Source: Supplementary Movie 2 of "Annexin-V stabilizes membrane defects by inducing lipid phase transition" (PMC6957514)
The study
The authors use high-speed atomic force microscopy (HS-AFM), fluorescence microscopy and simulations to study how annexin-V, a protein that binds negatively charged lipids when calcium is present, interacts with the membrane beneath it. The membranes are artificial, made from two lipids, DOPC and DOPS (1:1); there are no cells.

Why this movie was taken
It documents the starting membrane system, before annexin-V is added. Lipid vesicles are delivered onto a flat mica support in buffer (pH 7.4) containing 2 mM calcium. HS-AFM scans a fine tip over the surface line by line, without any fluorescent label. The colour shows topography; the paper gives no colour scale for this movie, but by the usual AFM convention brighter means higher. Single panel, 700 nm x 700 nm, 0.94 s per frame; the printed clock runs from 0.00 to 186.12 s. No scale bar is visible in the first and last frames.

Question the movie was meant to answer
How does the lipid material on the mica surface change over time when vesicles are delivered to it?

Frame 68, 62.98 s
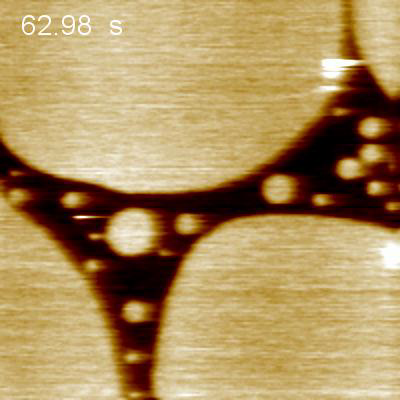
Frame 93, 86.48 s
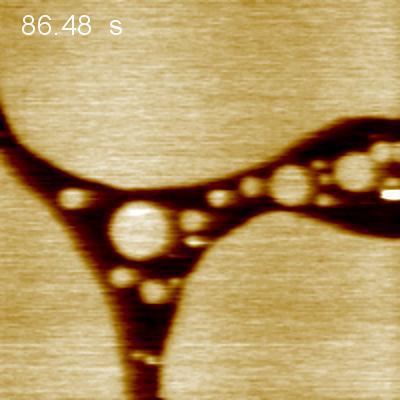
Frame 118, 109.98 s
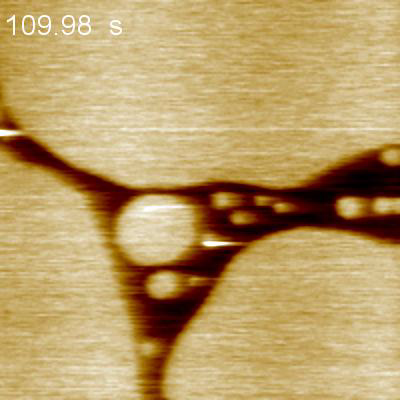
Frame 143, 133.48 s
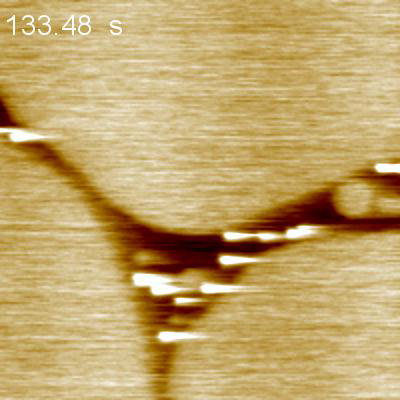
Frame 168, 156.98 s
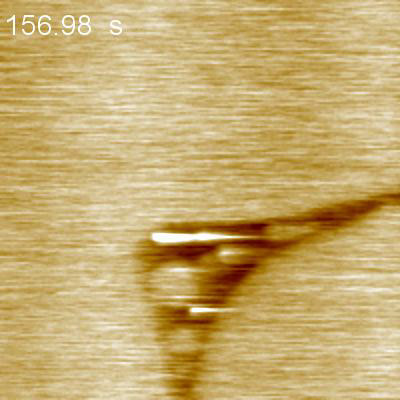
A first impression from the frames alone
Several separate bilayer fusions occur within one frame after seconds of near-contact. Seen: the largest island and its neighbour lie almost in contact at 94.94, 100.58 and 106.22 s. At 107.16 s (earlier note) they are a dumbbell, the two largest right-hand discs are gone into the upper sheet, and a small disc near the lower-left sheet has been lost to it. The smaller discs lower in the right arm stay within about 5 nm of their places between 106.22 and 109.98 s. Inference: independent fusions would rarely coincide within 0.94 s, so a shared trigger is plausible, such as a transient rise in tip force, a mechanical pulse, or one fusion displacing water and membrane so that the next gap closes. The untouched small discs argue against a general sweep by the tip.

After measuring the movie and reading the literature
Large membrane patches merge together; cause unproven
Three merges involving four larger membrane patches fall within about one scan, which looks unlikely for the largest patches if they acted independently, but this is one burst in one movie, spread over up to most of a second, with no shared trigger shown.

Bilayer patches on mica lower their edge cost by merging, so a crowded channel should empty by fusion. The question is whether fusions in frame 115 come too close together to be independent. The decisive tests, against the tip amplitude and error record and at lower force, cannot be run from this movie.

Three secure merges and one probable one first appear in frame 115: two central islands join, two large right-hand discs become bulges on the upper sheet, and a small disc between them disappears. The disc by the lower-left sheet merges a frame later, not in this frame. Bystander discs move about 5 nm or less.

The dumbbell is a composite. In its lower part the island gap is as in frame 114; from about row 230 upward it is bridged. The scan ran bottom to top and caught this merge midway. Movie 3 shows the same cut by measurement and Movie 5 by eye. Only this one of the three merges is timed; the discs may have merged up to about 0.8 s earlier (inference).

The pairs were primed. The upper-sheet edge closed on both right-hand discs (about 54 to 8 nm, frames 104 to 113, and about 27 to 10-16 nm), and the islands had been close since at least frame 96. Across the movie, 18 of 20 merges of discs of at least 400 px followed a gap below 16 nm.

The clustering result is mixed. Counting all tracked discs, a burst this size is unremarkable (P 0.17), though that tracker loses small discs. For discs of at least 400 px P is 0.07. For discs of at least 1000 px, 3 of 6 merges fall in frame 115, P 0.002, or 0.004 among near-contact discs only. These cutoffs followed the observation and the sample is small, but they count against full independence, and near-contact alone does not remove them.

No whole-field disturbance is seen: few saturated pixels, ordinary row step, no shift. Local tip help remains open: the island cut is at closest approach with a bright streak, and tips are known to drag DOPC patches together. The Movie 3 cut is not at closest approach, which speaks against it. One merge triggering another is also untested, since their order is unresolved.

The paper reports patch fusion and prints a half-scanned fusion in Fig. 3b, but not this burst or any single-fusion timing. Ordinary coalescence of primed patches is favoured at about 55%; a shared trigger is neither shown nor excluded.

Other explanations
(a) Local tip assistance at primed pairs, about 20%. For: the island merge (1 event) is cut at its row of closest approach (226-234) with a bright streak (peak 222-223) at rows 228-229; tips drag DOPC on mica into larger patches; no other explanation of the large-disc cluster is measured. Against: the streak may be the merge itself; the Movie 3 cut (row 165) is at the disc's lower edge, not at closest approach; other main-movie merges gave no clear cut; set-point ratio ~0.9, amplitude ~1 nm.
(b) One merge triggering the next through water or lipid displacement, about 15%. For: the largest-disc clustering; the disc-299 bulge lies beside the small lost disc. Against: the order of the events is unresolved; tracked bystanders moved no more than about 5 nm.
(c) Whole-field force jump or pulse, about 5%. Against: saturated pixels lower than in 97% of frames, ordinary row step, sheet brightness steady, shift <=0.1 px. Local streaks near the cut do occur, and amplitude and error records are not available.
(d) Splice, drift or display artefact, under 5%: clock continuous, frames differ smoothly, shift sub-pixel.

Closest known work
PMC3588056 (opened) is nearest: successive AFM scans of sparse DOPC on mica drag the lipid into larger patches. Same support and one of the two lipids; slower AFM, no single-fusion timing. PMC6957514 (opened): the same movie, reports patch fusion without timing. PMC9097520 (opened): lipid patches are expected to merge spontaneously, polymer patches keep a gap; other substrates, no burst statistics. PMC7496922 (opened): HS-AFM tips disturb protein binding on DNA origami under gentle scanning; not membranes. Left as new: only the unexplained coincidence of 3 large-disc merges in one frame. Five searches found no paper on correlated patch fusions.

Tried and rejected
A component-overlap merge count was too sensitive to streaks. The whole-movie scan-direction test was uninformative (96 of 186 frames); direction rests on row-by-row comparison of two merges and one seen by eye. The first island-gap measure was wrong and replaced. The tracker put the dumbbell halves in frame 116 as two ends; corrected in a check. Glitch frames 17 and 198 did not settle scan direction. Frames 4, 42, 55, 57, 117, 131 gave no clear further cut, 168 a mixed one. My earlier view that near-contact removes the clustering was tested and not upheld for large discs.

